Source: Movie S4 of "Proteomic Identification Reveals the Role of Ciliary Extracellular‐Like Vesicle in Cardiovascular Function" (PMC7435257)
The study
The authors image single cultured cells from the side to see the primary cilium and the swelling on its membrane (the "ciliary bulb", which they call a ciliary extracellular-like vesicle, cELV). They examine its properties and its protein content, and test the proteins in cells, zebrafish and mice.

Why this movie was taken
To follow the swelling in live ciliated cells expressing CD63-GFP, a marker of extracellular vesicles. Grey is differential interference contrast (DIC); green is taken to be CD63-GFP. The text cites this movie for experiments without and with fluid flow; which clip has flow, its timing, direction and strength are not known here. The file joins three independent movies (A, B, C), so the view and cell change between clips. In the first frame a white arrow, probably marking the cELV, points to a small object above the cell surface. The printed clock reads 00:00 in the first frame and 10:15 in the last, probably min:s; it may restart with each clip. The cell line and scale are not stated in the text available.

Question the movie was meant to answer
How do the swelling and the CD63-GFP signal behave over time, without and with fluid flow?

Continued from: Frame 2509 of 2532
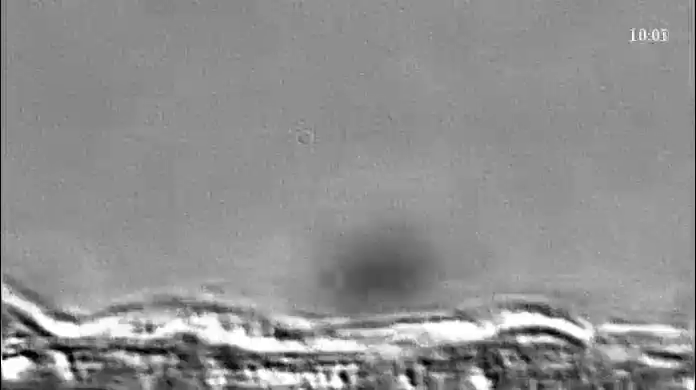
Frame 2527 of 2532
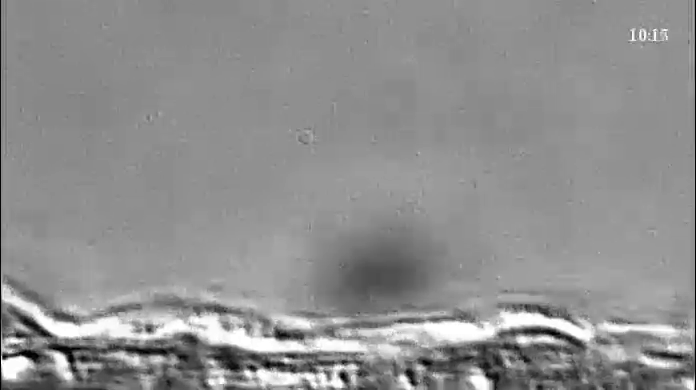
The released cELV is not seen back at its old position at the end of this interval, about 10:15, which supports true loss over a long elastic swing: a tethered body should have recoiled toward the dip between the apical crests and stayed. The faint body that showed beside the old site just after 10:00 is gone by 10:05, so it was probably passing, although one view cannot identify it. The apical outlines stay fixed, so neither cell movement nor field drift hides a return.

A small, rounded dark body also appears in the medium at about 10:05, well to one side of the dip, and is gone by about 10:11. It may be the same body carried on, or another vesicle or debris, and either suggests that the medium is still moving. It could also be the cELV carried back briefly, and one sighting gives neither its direction nor its origin.

The hazy shadow persists without a visible cilium. No fluorescence is shown in this clip, so cargo stays untested. Clip C therefore shows a body leaving with the flow after minutes near one site, but not its break from a cilium, its exosomal identity, or whether flow caused the release.

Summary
The primary cilium carries membrane swellings into the medium on a flexible shaft anchored at the apical surface. In clip A (00:00–05:56), the probable cELV stays near one place and carries a compact CD63-GFP spot, confirmed in a fluorescence-only version, although no shaft is visible. In clip B, the cilium stands upright until about 00:50, tilts to about 50° above the cell by 01:05 and to about 30° by 02:55, pivoting near its base and carrying a small tip body and a larger, two-lobed, probably tethered one. It stays low until about 04:00 and rises to about 50° by 04:20. The bodies are present at 05:10 and gone at 05:15, when the shaft has sprung to about 70°. Clip C's body swings over fixed cells along one arc centred near the crest until about 02:10, strong evidence for an unseen tether. The view then jumps, so the body followed afterwards may not be the same one. That body sinks until 09:52, moves off from about 09:54 and leaves view by 09:57. It moves with the medium, but neither separation is caught.

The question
The movie answers this partly. Clip A shows a swelling keeping CD63-GFP, with fluctuating brightness and no visible detachment (frames 61–391 and 481–835); the two versions drift differently against their printed clocks, so their times cannot be matched exactly. Clip B supports loss of swellings from a visible cilium (frames 1211–1216), within one 5 s gap. Clip C shows a body carried away (frames 2106–2411), but its link to a cilium is inferred. Clips B and C display no fluorescence at all, even from the cells, so they cannot test CD63-GFP in what leaves. "Exosome release" is therefore unproven. Flow is not labelled in any clip. Late in clip C, the cELV and a higher passing body move in the proportion expected of shear over the cells, which indicates flow; clip B's lean resembles the bending under labelled flow in the paper's Movie 2. Whether flow causes release stays open. Other work, partly from this group, reports that flow promotes ciliary vesicle release [PMC9438925].

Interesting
First, the cilium in clip B loses its swellings and rebounds in the same 5 s. In Movie 2, a cilium rebounds when flow stops and keeps its swelling, so rebound alone does not show release. Loss may have unloaded the cilium, or a flow change may have caused both. I am confident of the coincidence and unsure of the cause. Tracking beads while severing a swelling with a laser would separate these.

Second, the larger body keeps a nearly constant gap from the tip through large swings and resolves as two lobes at about 01:10, 02:25 and 04:00, giving three bodies in a row. This could be beads on a thin membrane thread that later breaks. A tether is likely, its nature uncertain; a ciliary membrane marker with fast imaging, or correlative electron microscopy, would test it.

Third, one CD63-GFP body drifts freely in clip A while the swelling keeps its own spot. It may have been shed by another cilium or secreted from the cell body; confidence in the body is fair and in its origin low. A ciliary membrane marker beside CD63-GFP, in cells with and without cilia, would tell them apart.

